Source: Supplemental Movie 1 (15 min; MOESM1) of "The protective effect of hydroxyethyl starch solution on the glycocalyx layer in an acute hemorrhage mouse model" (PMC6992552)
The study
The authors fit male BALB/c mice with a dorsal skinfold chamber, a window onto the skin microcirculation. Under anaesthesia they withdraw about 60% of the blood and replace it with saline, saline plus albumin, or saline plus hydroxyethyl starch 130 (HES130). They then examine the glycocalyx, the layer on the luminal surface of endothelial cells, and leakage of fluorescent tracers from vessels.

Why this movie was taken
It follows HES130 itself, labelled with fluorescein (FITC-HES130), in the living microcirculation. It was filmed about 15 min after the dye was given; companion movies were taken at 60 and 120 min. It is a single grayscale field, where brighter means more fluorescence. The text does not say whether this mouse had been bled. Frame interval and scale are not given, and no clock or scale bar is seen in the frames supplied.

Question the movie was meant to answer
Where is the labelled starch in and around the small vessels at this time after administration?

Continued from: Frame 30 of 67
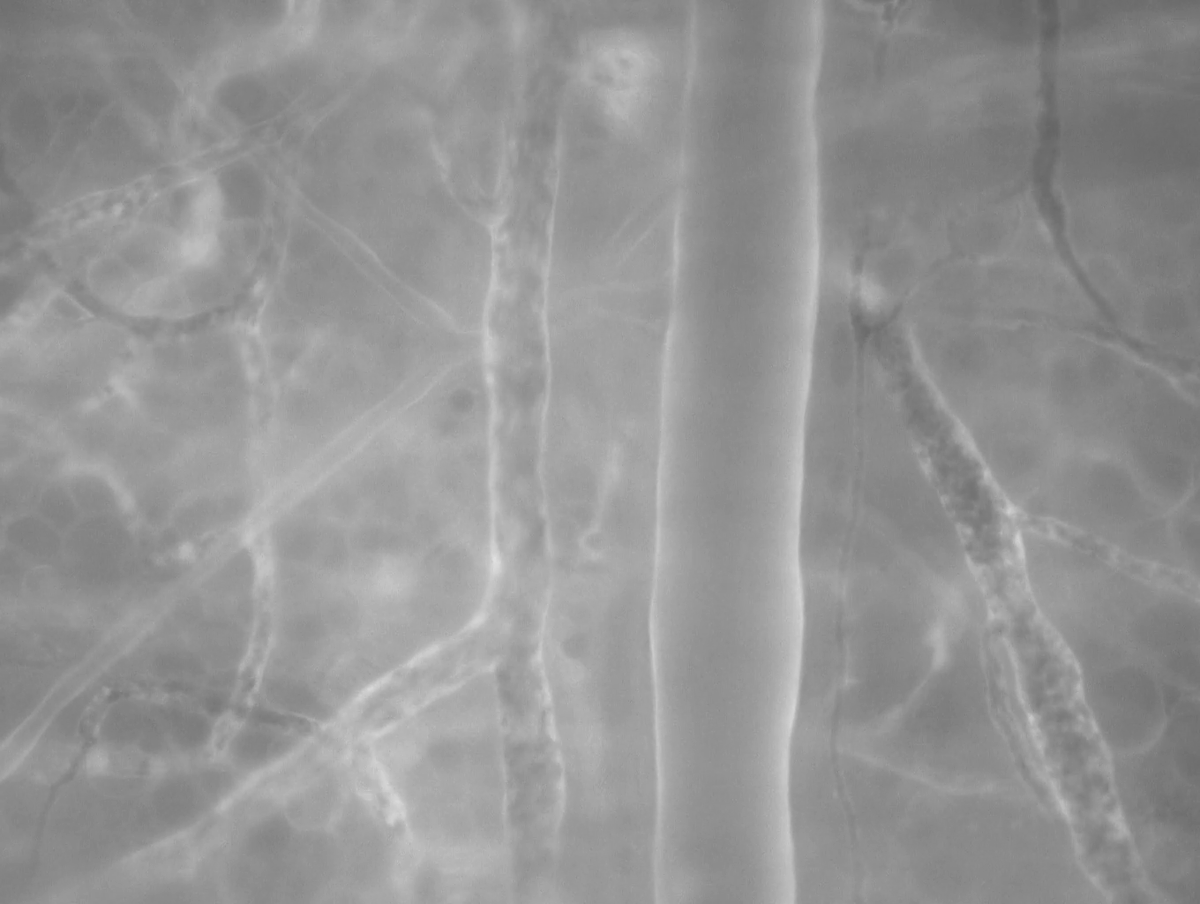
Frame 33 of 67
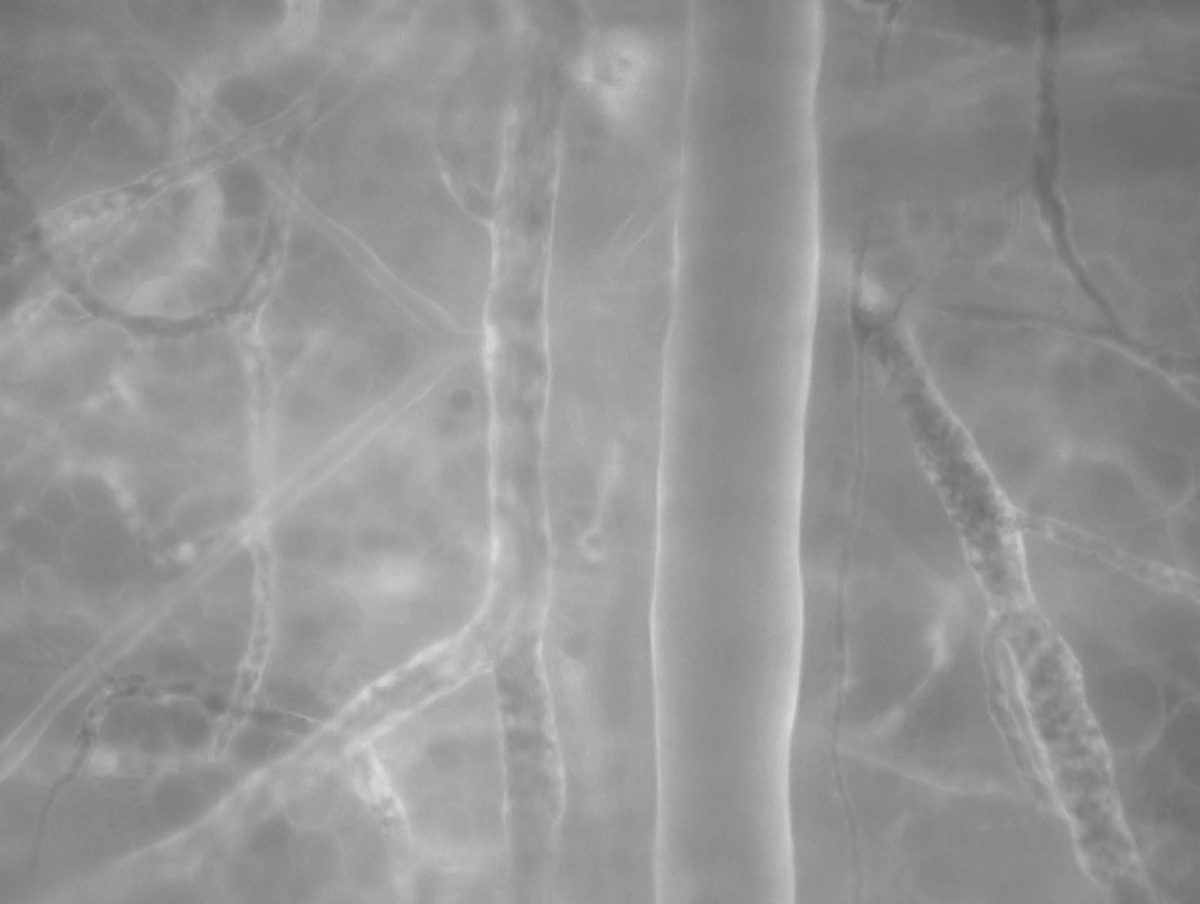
A train of red cells is entering a fine vessel that leaves the dark narrow vessel's junction beyond the oblique vessel. The fine vessel was a pale, thin double line; the dark front starts at the junction and covers the fine vessel's length within about three frames, heading for the oblique vessel's tapered end. Blood arriving at this junction also continues up the dark narrow vessel, so here one vessel divides into two and shares its cells unequally between them. The dark column displaces starch-bearing plasma, and the surrounding tissue does not change, so a focal shift is unlikely.

At the fork, the plasma-rich stretch has reached the junction: mottling ran through it one frame ago, and pale streaks now sit above a darker column. The pale zone's contrast therefore depends partly on what the tributaries deliver. Bright beads along the trunk wall also shift, consistent with marginal plasma pockets.

The patch beside the trunk keeps brightening as it moves toward the trunk, without a spreading halo, so new leakage remains unproven.

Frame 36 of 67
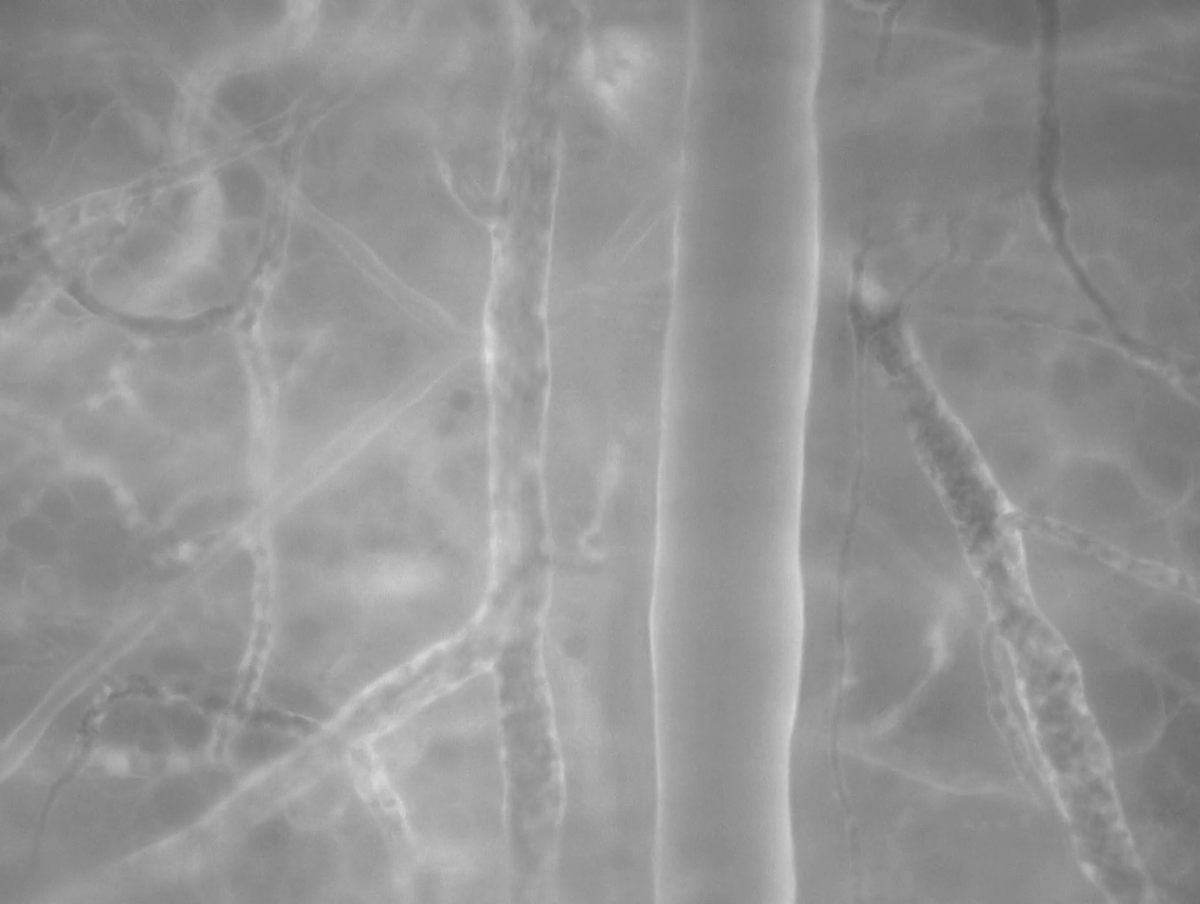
The red-cell train has now passed along the fine vessel. Its dark column clears first near the junction with the dark narrow vessel and last at the end toward the oblique vessel, leaving a faint line with pale edges as starch-bearing plasma follows. A single train of limited length fits this better than flow starting and stopping. The dark narrow vessel keeps receiving the denser share of cells.

At the fork, the pale zone gives way as dark mottling extends up from the lower trunk, then an oblique dark streak crosses between the two incoming streams. This again favours changing cell and plasma content over fixed haze. A short, fine dark line meeting the trunk's opposite wall just above the fork also becomes clearer. It is probably a small vessel now filling with red cells, which could drain into the trunk there, but movement within it is not resolved.

The widest vessel's starch-bright margins persist, and the patch beside the trunk drifts toward the trunk without spreading, so there is still no visible new leakage.

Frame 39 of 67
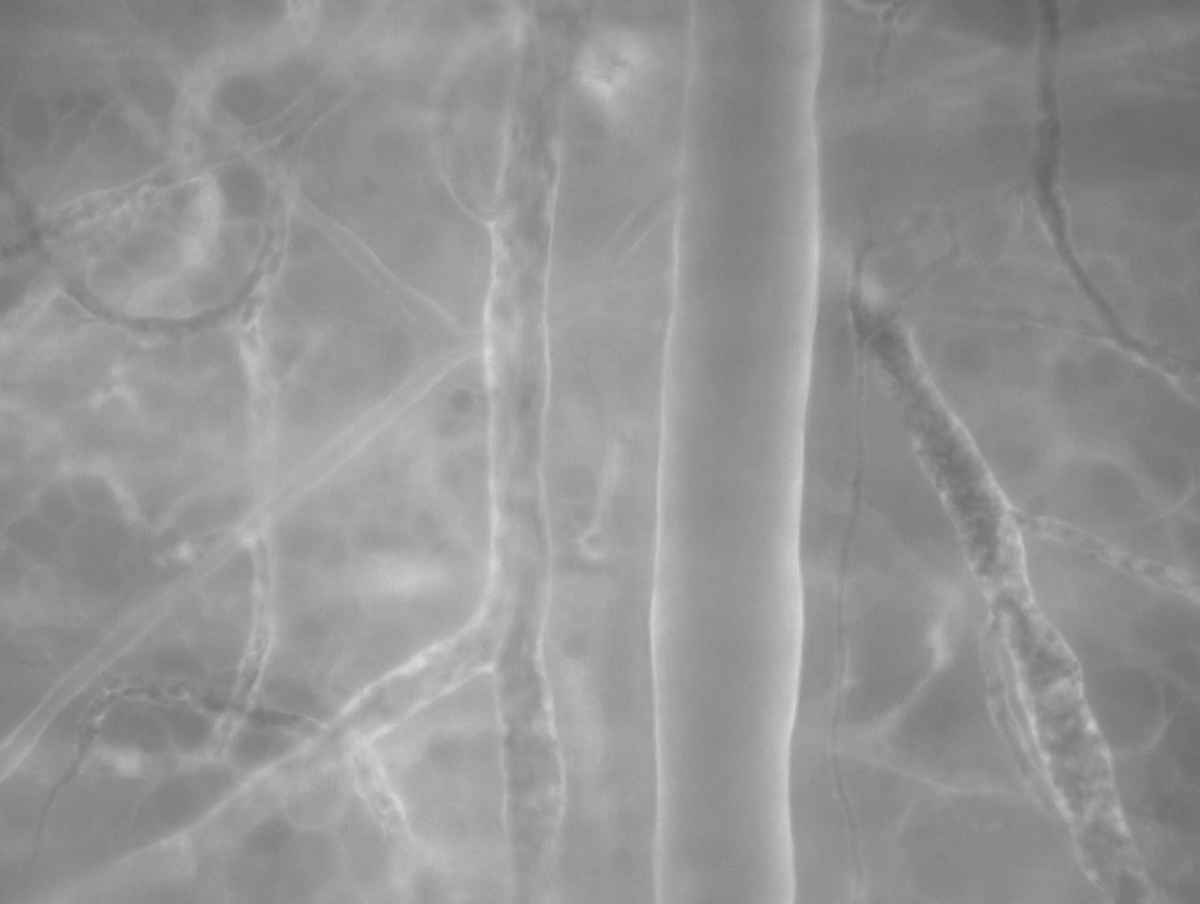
Red cells and starch-bearing plasma now run partly side by side in the branching vessel. Above the fork, dark mottling lies along the wall opposite the side branch, while a paler lane follows the side-branch wall. This layering fits laminar flow, in which neighbouring streams mix little. Because both lower branches flow into this trunk, the paler lane is plasma-rich blood from the side branch, and the darker lane comes from the other side of the junction, as in a collecting venule.

The short vessel opposite the fork stays dark up to the trunk, so it is probably packed with red cells and may supply the lane beginning beside it. The oblique vessel keeps draining toward its wide end, and the fine vessel leaving the dark narrow one remains pale, carrying mostly plasma. The widest vessel's margins do not widen, and the patch beside the trunk shifts toward the trunk rather than spreading, so no new starch leakage is visible.

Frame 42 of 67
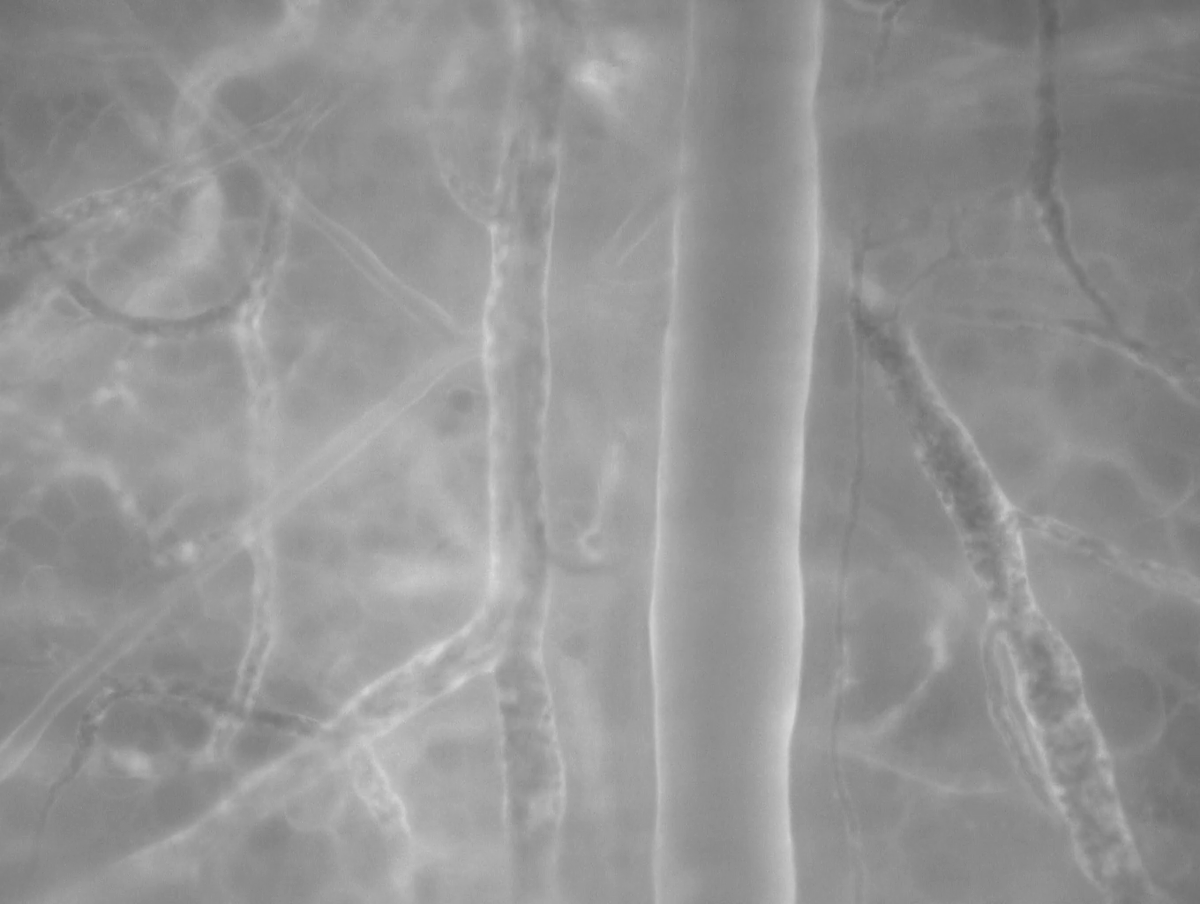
The branching vessel keeps its red cells and starch-bearing plasma in neighbouring streams. A paler lane follows the side-branch wall above the fork while a darker lane hugs the opposite wall, so the layering is more than a passing clump. The side branch carries oblique streaks that bend into the pale lane, and the lower trunk's granular column ends sharply at the fork. These streams converge rather than divide, and the trunk above moves about twice as fast as the lower column, so cells there blur into streaks.

The small connecting vessel opposite the fork is at its darkest, and the dark lane is strongest from its mouth onward. Red cells from this vessel would stay against the wall they enter along, so it is probably a third tributary.

The bright patch has slid up to the trunk's wall, as plasma in a deeper vessel would. The widest vessel's starch-bright margins show no spread, so new leakage is still not visible.

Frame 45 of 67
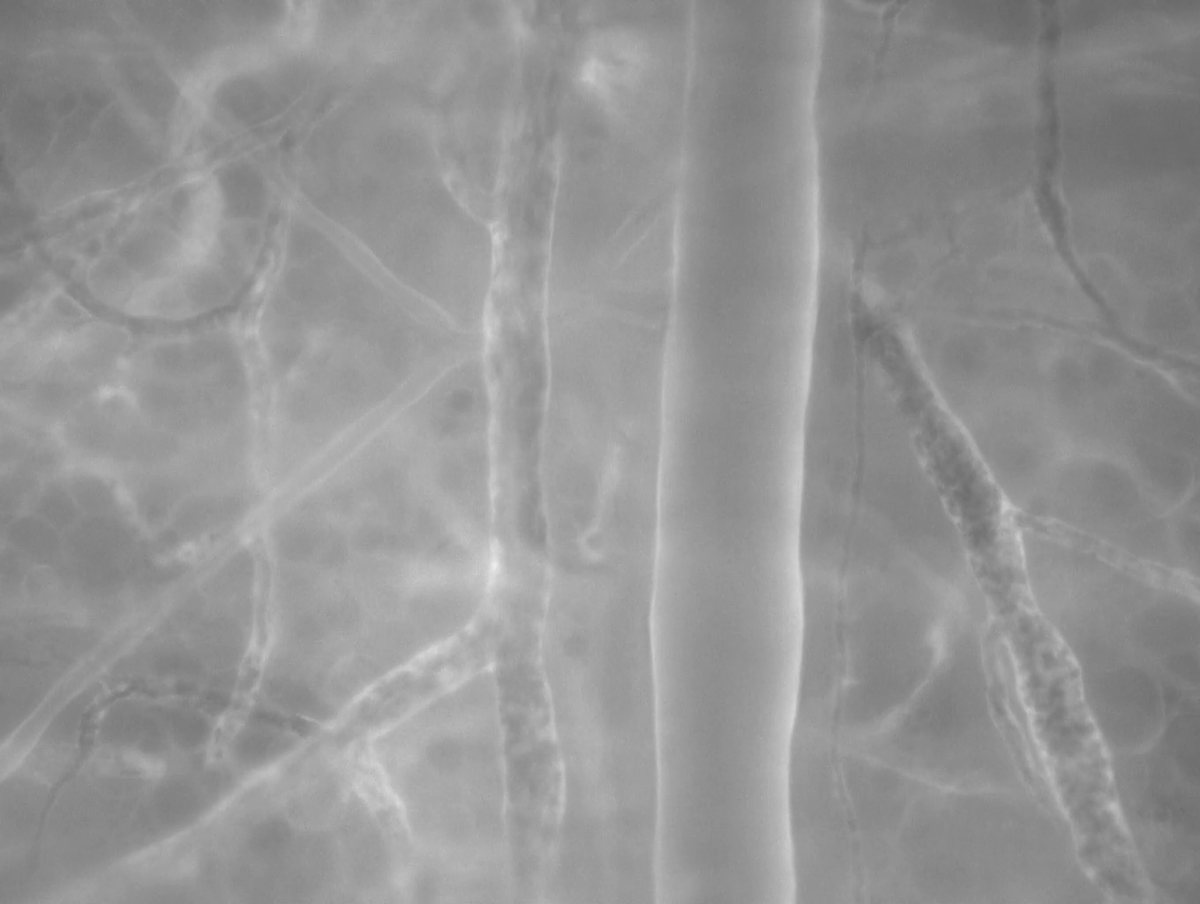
The branching vessel is gathering separate streams of red cells and starch-bearing plasma. The dark lane along the wall opposite the side branch persists, and in these frames its lower end repeatedly lies where the small connecting vessel meets the trunk, with a pale gap between it and the lower column. Since blood moves up the trunk away from the fork, red cells entering from that vessel would be carried along its wall in just this way. The lane is therefore more likely the small tributary's stream than a continuation of the lower column. Cell movement through the small vessel itself is still unresolved.

The bright spot on the side-branch wall just above the fork grows as the deeper patch reaches that wall, so it probably includes unfocused plasma arriving there rather than steadily accumulating wall-bound starch. The oblique vessel stays perfused. The widest vessel's margins gain no halo, and no tissue patch spreads, so new leakage remains undetected.

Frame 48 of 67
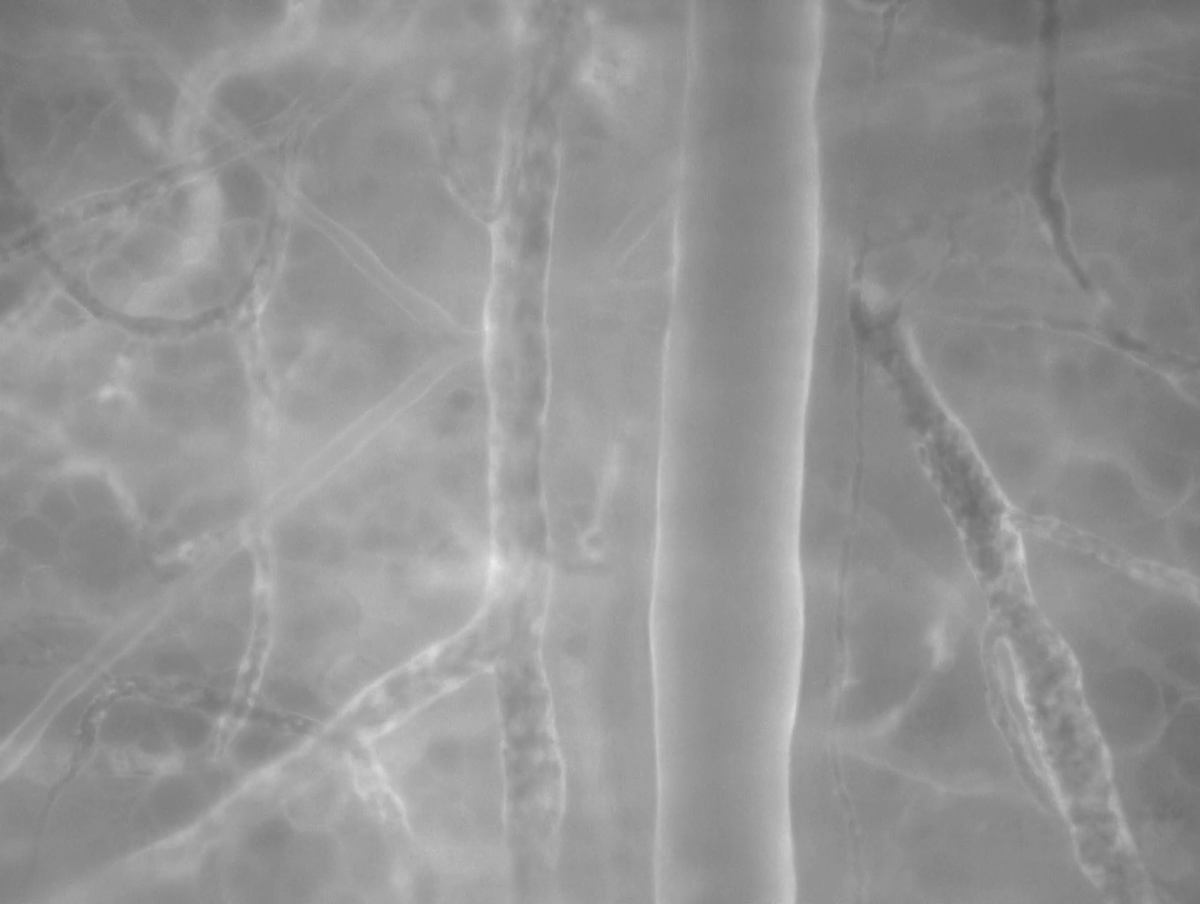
A short stretch of starch-bearing plasma is passing through the dark narrow vessel beyond the oblique vessel, which makes its flow plain. The pale gap appears at the junction with the fine vessel, then moves up the column in the next two frames, with packed red cells ahead of and behind it. Blood therefore reaches the junction from the far side, divides, and continues up this vessel as well as along the fine one. The vessel is not stalled; its column usually looks uniform because its cells are packed closely.

At the fork, the darker lane still follows the wall opposite the side branch and the paler lane the other wall, while a pale zone separates that lane from the lower column. The small connecting vessel again reaches the trunk at the lane's lower end, consistent with a dark tributary stream joining the two from below.

The widest vessel's starch-bright margins show no spreading halo, so new leakage remains undetected.

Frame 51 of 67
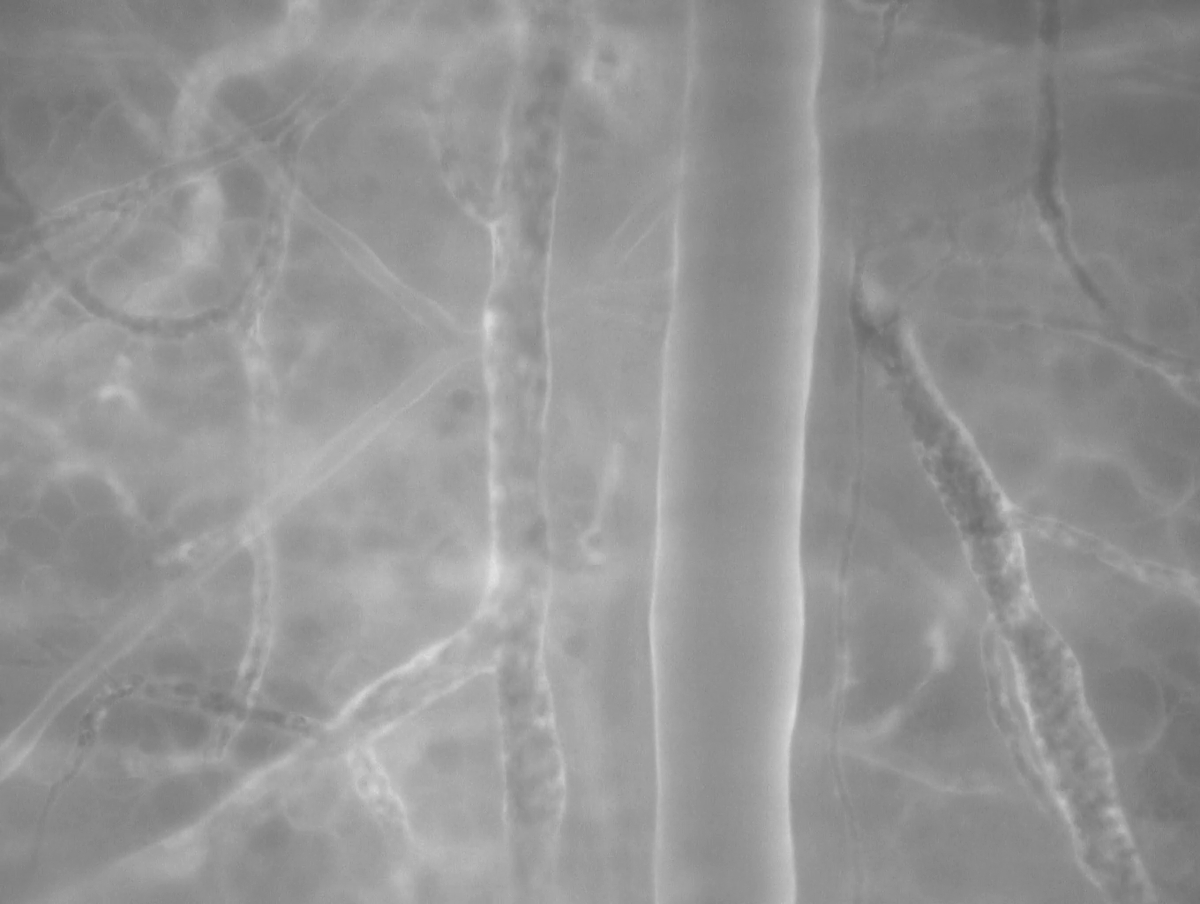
The plasma gap keeps travelling up the dark narrow vessel, away from its junction with the fine vessel, and red cells follow it. The gap slows and fades as it reaches the wider part, probably because the same flow spreads over a larger cross-section and cells mix across the gap. At the junction the column is dark in one frame and thinned in the next, as short trains of cells alternate with starch-bearing plasma in the arriving blood. This is continuous perfusion with a varying cell content.

In the branching vessel, the dark lane opposite the side branch begins at the mouth of the small connecting vessel, breaks up, then leaves a dark patch just above that mouth. Cells entering there in bursts and carried up the trunk would do this, though no individual cell is tracked from one vessel into the other. Mottling also runs through the fork again, so its pale zone is still transient.

The widest vessel's starch-bright margins gain no halo, and the tissue patches do not spread, so new leakage remains undetected.

